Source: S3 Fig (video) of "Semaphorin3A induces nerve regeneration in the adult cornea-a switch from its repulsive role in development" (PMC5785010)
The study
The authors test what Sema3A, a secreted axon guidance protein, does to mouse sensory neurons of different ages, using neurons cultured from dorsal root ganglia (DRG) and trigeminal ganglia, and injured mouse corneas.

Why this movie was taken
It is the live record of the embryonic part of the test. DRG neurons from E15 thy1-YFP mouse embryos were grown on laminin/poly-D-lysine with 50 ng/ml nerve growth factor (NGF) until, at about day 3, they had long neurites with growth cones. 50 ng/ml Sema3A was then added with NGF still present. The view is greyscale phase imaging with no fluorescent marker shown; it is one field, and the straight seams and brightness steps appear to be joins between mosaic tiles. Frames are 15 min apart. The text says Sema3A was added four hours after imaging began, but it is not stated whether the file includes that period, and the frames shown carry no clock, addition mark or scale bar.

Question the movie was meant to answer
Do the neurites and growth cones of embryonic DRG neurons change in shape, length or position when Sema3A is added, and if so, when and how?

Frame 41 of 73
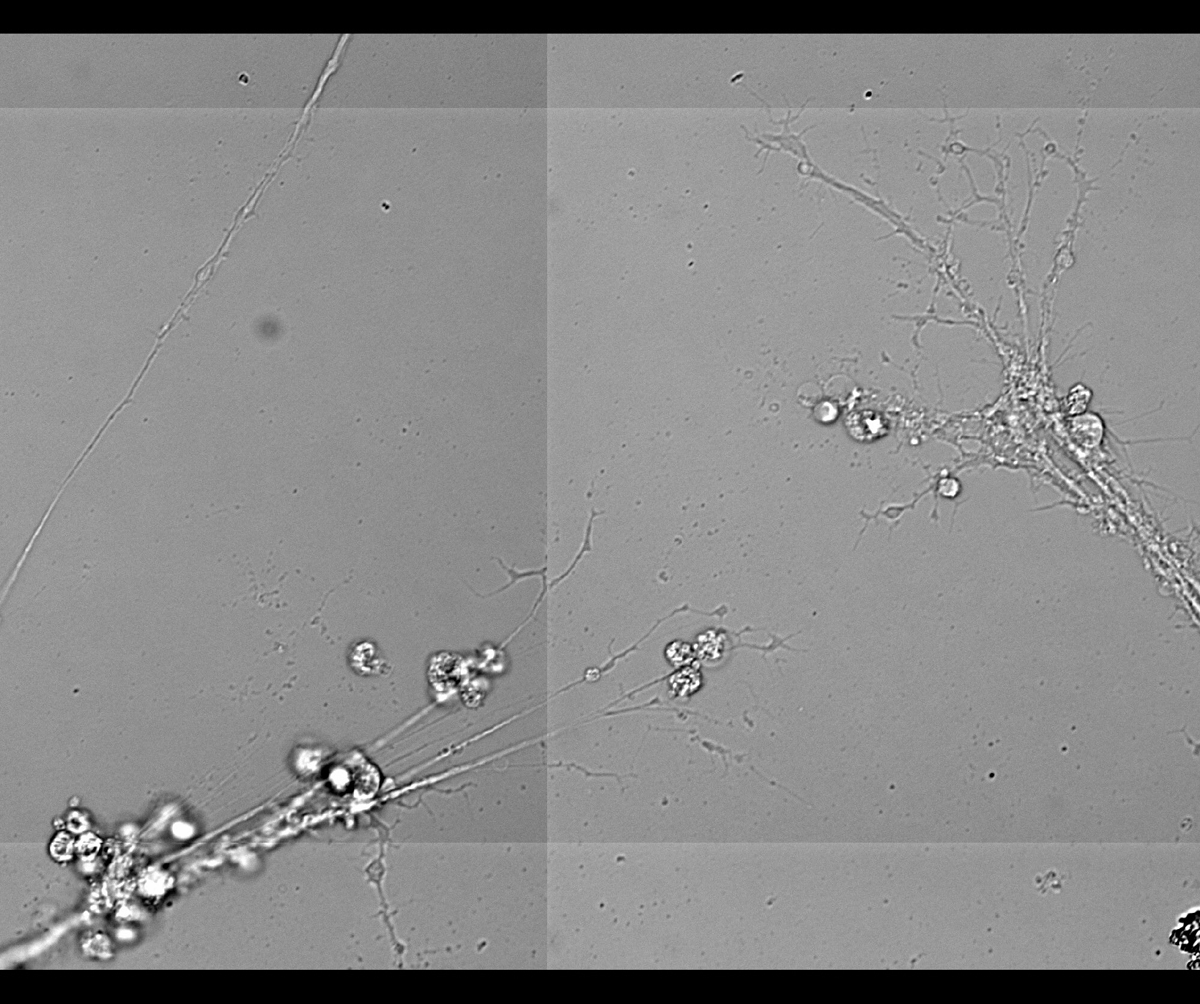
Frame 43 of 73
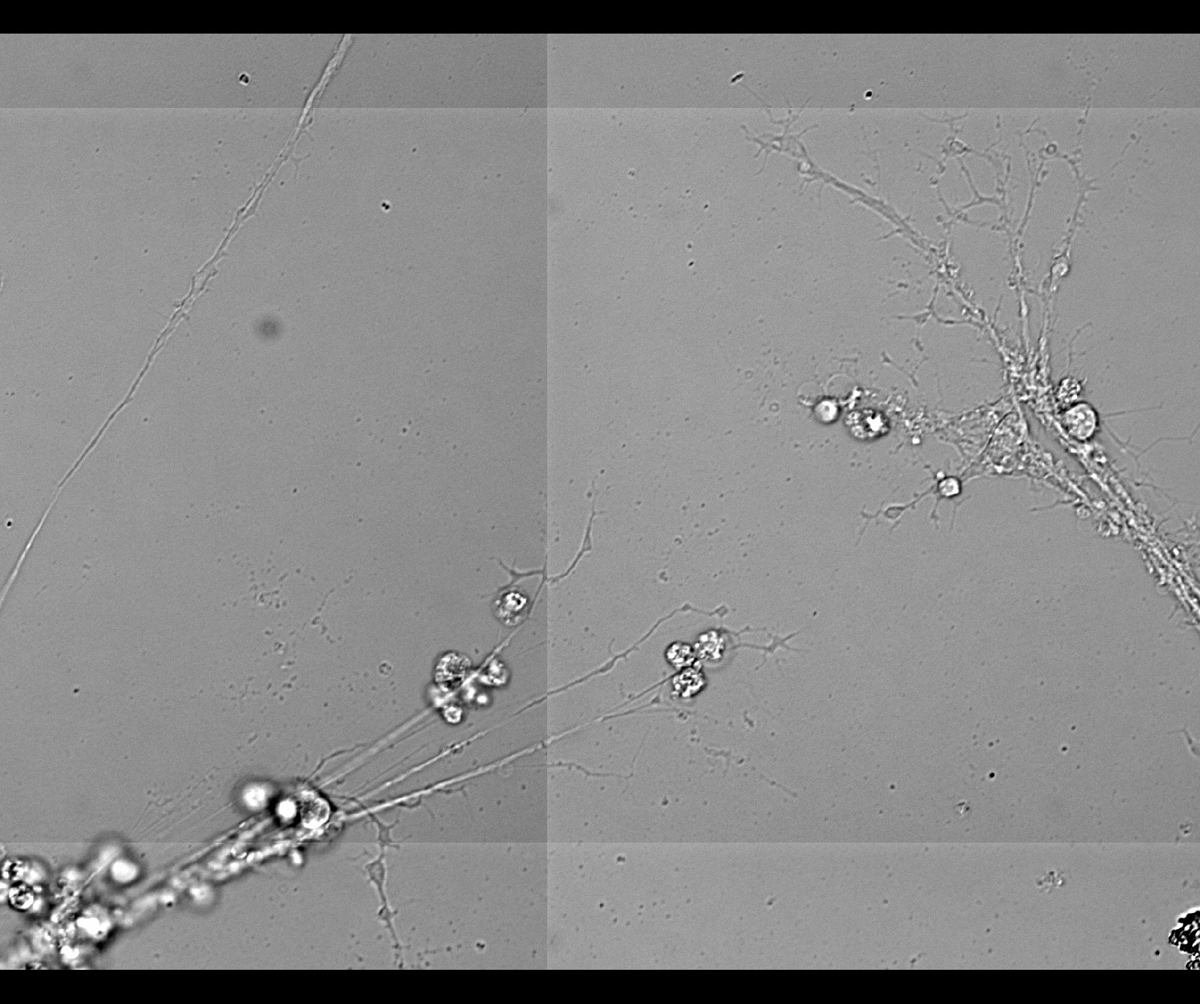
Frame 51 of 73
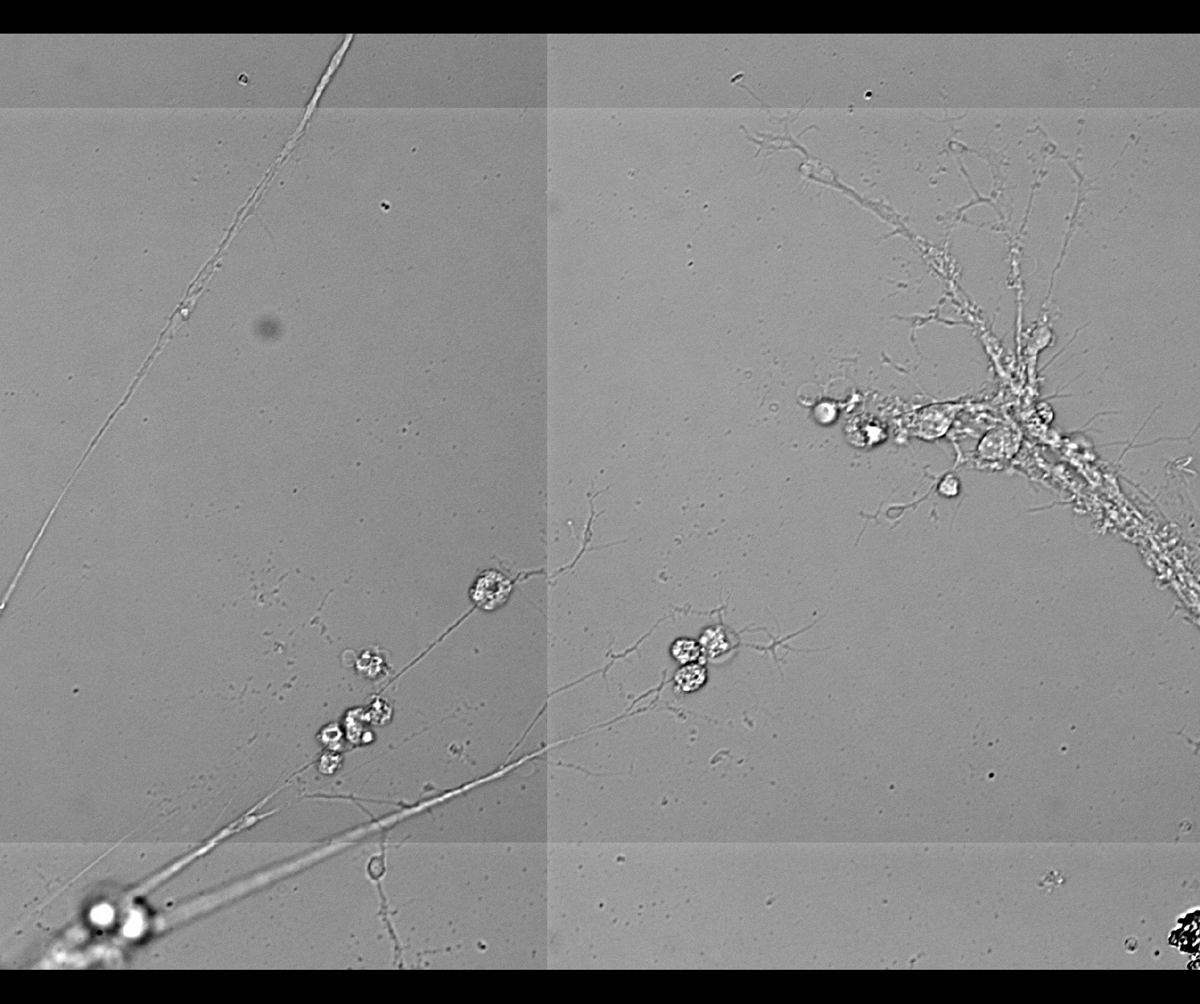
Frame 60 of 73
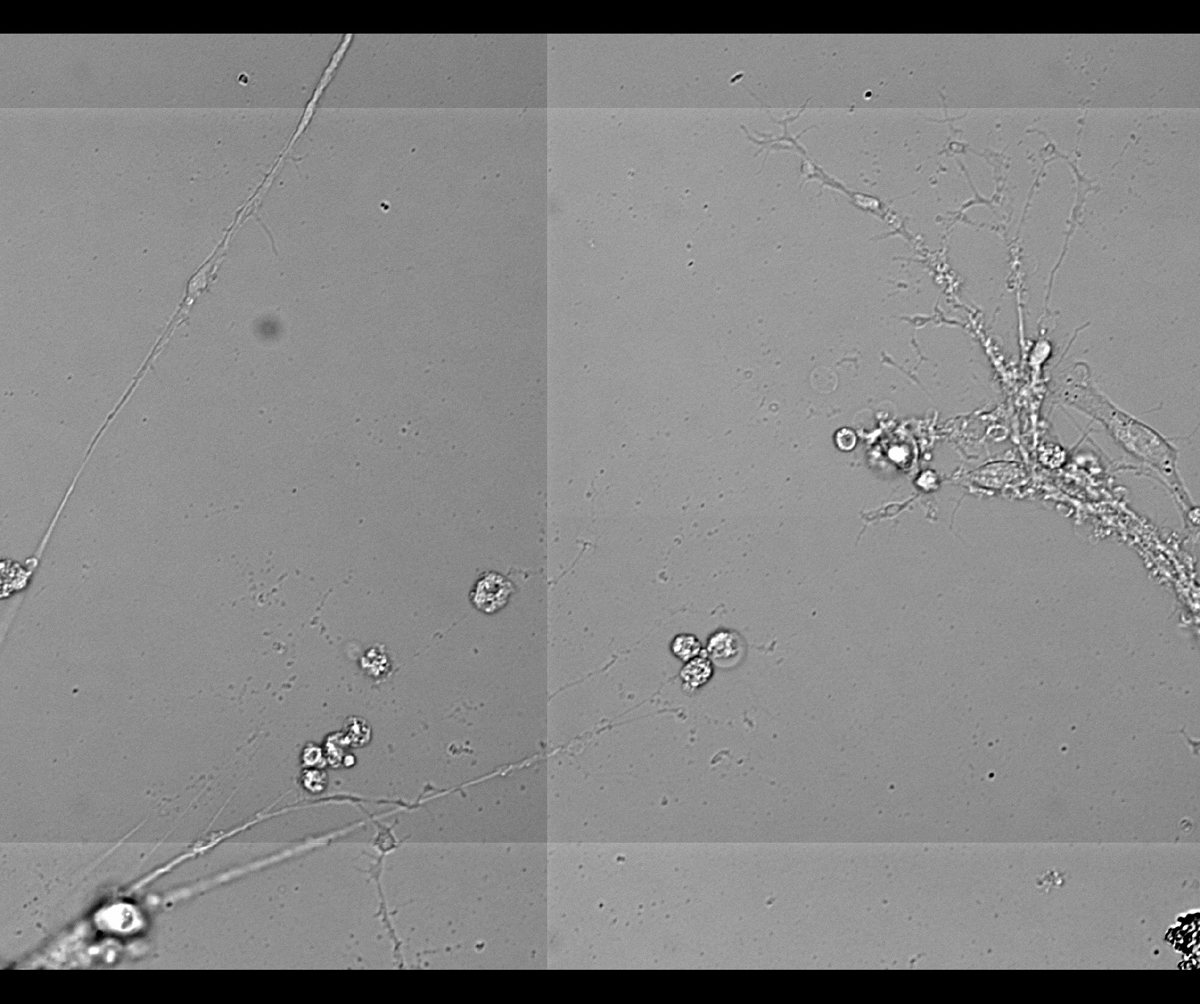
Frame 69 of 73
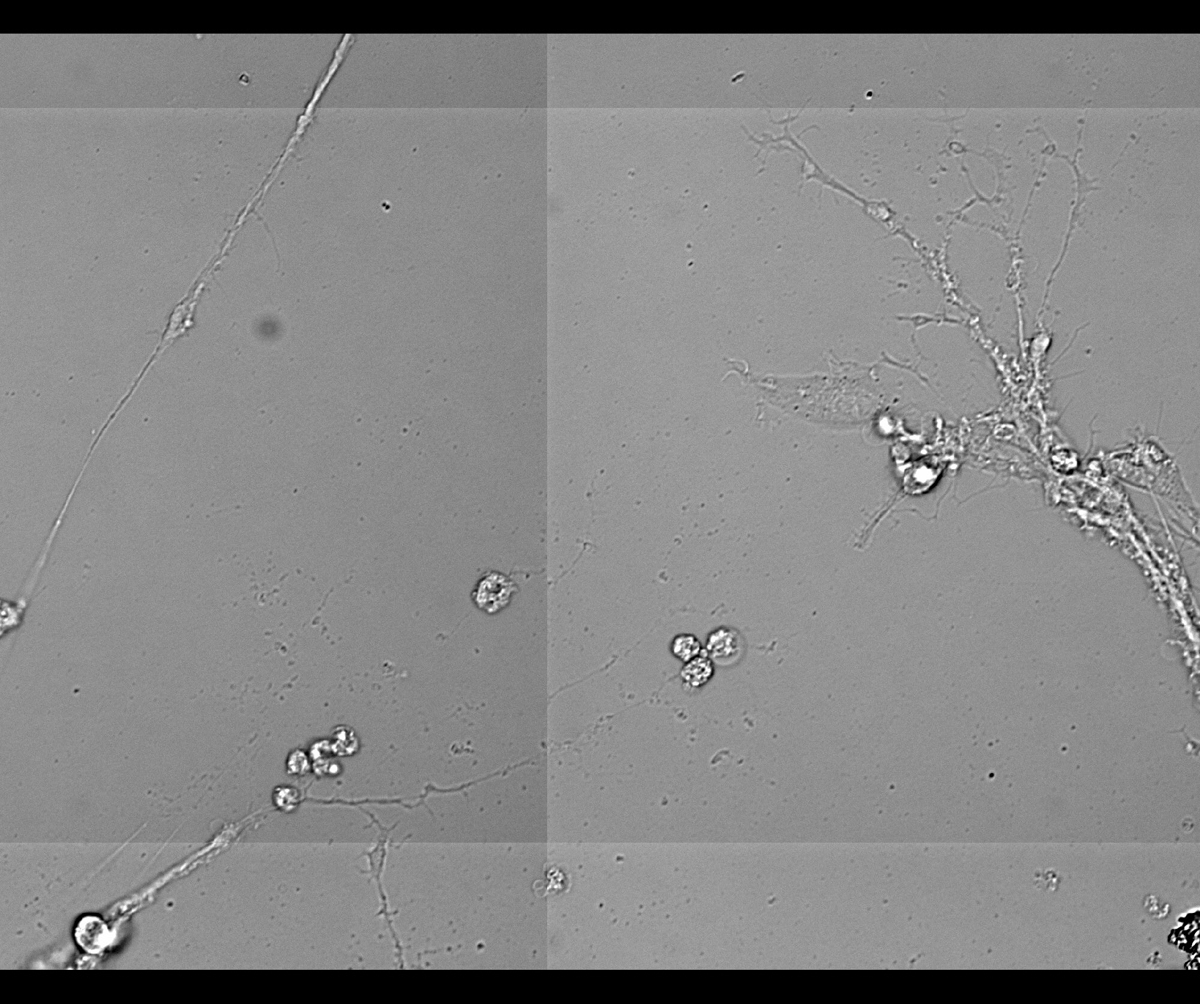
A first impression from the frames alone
Distal anchors are lost without the hub recoiling; the hub later shifts briefly tipward. Forward tips still show spiky endings at frames 50-51 and have lost them by frame 52. If they carried the tension of the retracting shaft, their loss should release the hub baseward. Instead the hub stays almost still, moves slightly tipward around frame 58 and returns by frame 60. Shaft retraction had already slowed before the tips went. The tips may therefore have broken down in place after tension had fallen, or the bridge to the downward neurite may already have carried the load. This complicates the simple picture of contraction tearing growth cones off.

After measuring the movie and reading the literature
Nerve tips fade mostly where they stand
In one bundle of embryonic sensory nerve fibres treated with Sema3A, three forward tips and the adjoining cable faded within 15 minutes, at least two of the tips without moving, and the cell cluster behind them did not visibly spring back.

What cannot be tested comes first: there is one bundle, no control movie, no force or membrane signal, and one frame per 15 min. In-place registration failed for one of three tips.

The first reader saw forward tips vanish near frame 52 while the hub stayed put, and argued that tips bearing tension should have let it spring back.

The loss is real. From 51 to 52 all three tips lose 30-45% of their contrast and the neighbouring shaft 60%; dirt, debris, empty substrate and other neurites do not, and the background registers to half a pixel. The right tip and shaft are clear alone (z -5.0, -7.5); the other two tips are weak alone (-1.8, -2.0).

'Anchors lost' goes too far. Remnants of two of three tips stay within 1 px from frame 50 to 60, strands still join shaft to tips, and the shaft turns beaded. The lower tip could not be matched. A side branch of the same bundle left dotted traces in place earlier, more slowly (by eye).

The hub moved 28-40 px per frame baseward until 48, about 10 at 49-51, and +2 px tipward at 52. Noise afterwards is 12 px, so a small or brief recoil is not excluded. The 'tipward' shift at 56-58 points 57 degrees upward against a cable at 25 degrees, and similar jumps recur at 67, 68 and 73.

One measurement goes against both the reader's 'tension had fallen' and a simple 'nothing was released': two of three round cells beside the tips shift outward by about 9-10 px around the break. The drift began earlier, so it is weak evidence of some release.

Why no recoil? The remnants stayed attached, and a second cable joins the hub to the bridge. When the proximal lower cable also disintegrates at 63-66 the hub again does not jump. Load on the bridge is plausible but untested. S2 Fig shows the bundle leading to a large aggregate held by other cables.

The paper reports collapse and retraction; Fig 2B looks like frame 51, just before the fading. The nearest opened paper, PMC8612704, describes thinning, swelling and fragmentation of injured DRG axons. What is left as new is only the setting, seen once. The event speaks against tearing for two of three tips, and says little about tension or about what Sema3A does.

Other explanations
1) Tension had already fallen. For: retraction slowed from about 33 to about 9 px/frame at 49. Against: cables look straight at 48-51; 2 of 3 tip-side cells move outward around the break, as if some pull ended, although drift began earlier. About 25%.
2) Hub stopped by shaft geometry at its aggregate: S2 Fig shows a large aggregate just off the field, tied by other taut cables. Untestable off-screen; about 25% as a contributor.
3) Contraction tore the tips off. Against: 2 of 3 remnants do not move. The lower tip is untested, so tearing there stays open. About 10%.
4) Recoil present but under about 10-12 px or over within 15 min. About 20%; the outward cell shifts make a small release more credible.
5) Focus, drift or spliced frame. Against: static controls unchanged. Under 3%.
The rivals overlap, so the figures need not sum to 100%. The late hub shift fits rolling of hub cells or pull from the upper cable and bridge; not separable.

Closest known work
Nearest: PMC8612704 (opened, passages). Single injured DRG axons thin, swell and fragment soon after a late calcium rise, with loss of membrane integrity. Same: thinning, beading and fragmentation of sensory axons. Differs: axotomy and SARM1, fluorescent labels, no Sema3A. Left as new: only the setting, one Sema3A-retracting bundle with several tips and shaft fading in one interval and a hub that does not recoil.
PMC5478281 (opened, passages): tension-bearing axon networks with zipper vertices; the network can collapse when substrate attachments are disturbed. Same: load sharing between cables. Differs: no in-place breakdown, no Sema3A.
PMC2217550 (opened, passages): Sema3A retracts DRG growth cones and axons within 3 h; NGF removal may cause Wallerian-like degeneration. Same: Sema3A retraction. Differs: no shaft breakdown or mechanics in the passages read.
PMC7815929 (opened, only the abstract matched): adhesion patches temporarily arrest retraction of cut axons. Differs: cut axon.
PMC6399429 (search abstract only, not opened): DRG axon fragmentation after NGF withdrawal needs calcium entry.

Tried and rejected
First hub tracker jumped to the black border after frame 51 and was dropped; the energy-centroid tracker was checked by overlay. Cable-ridge and slope fits were captured by the tile seam at y 842 and not used. Lower-tip template matching failed. My earlier statement that the bridge neurite lengthens along the dead cable's track is withdrawn as a measurement: darkness rises at x 450-470 by frame 64 but stays at background level from x 490 on; the longer extension is by eye only. In-place was earlier stated for all tips; it is now limited to 2 of 3. Tip-side cell tracking is weak for the right cell at frames 51-52 (score 0.37). No conversion to micrometres: the file has no scale.

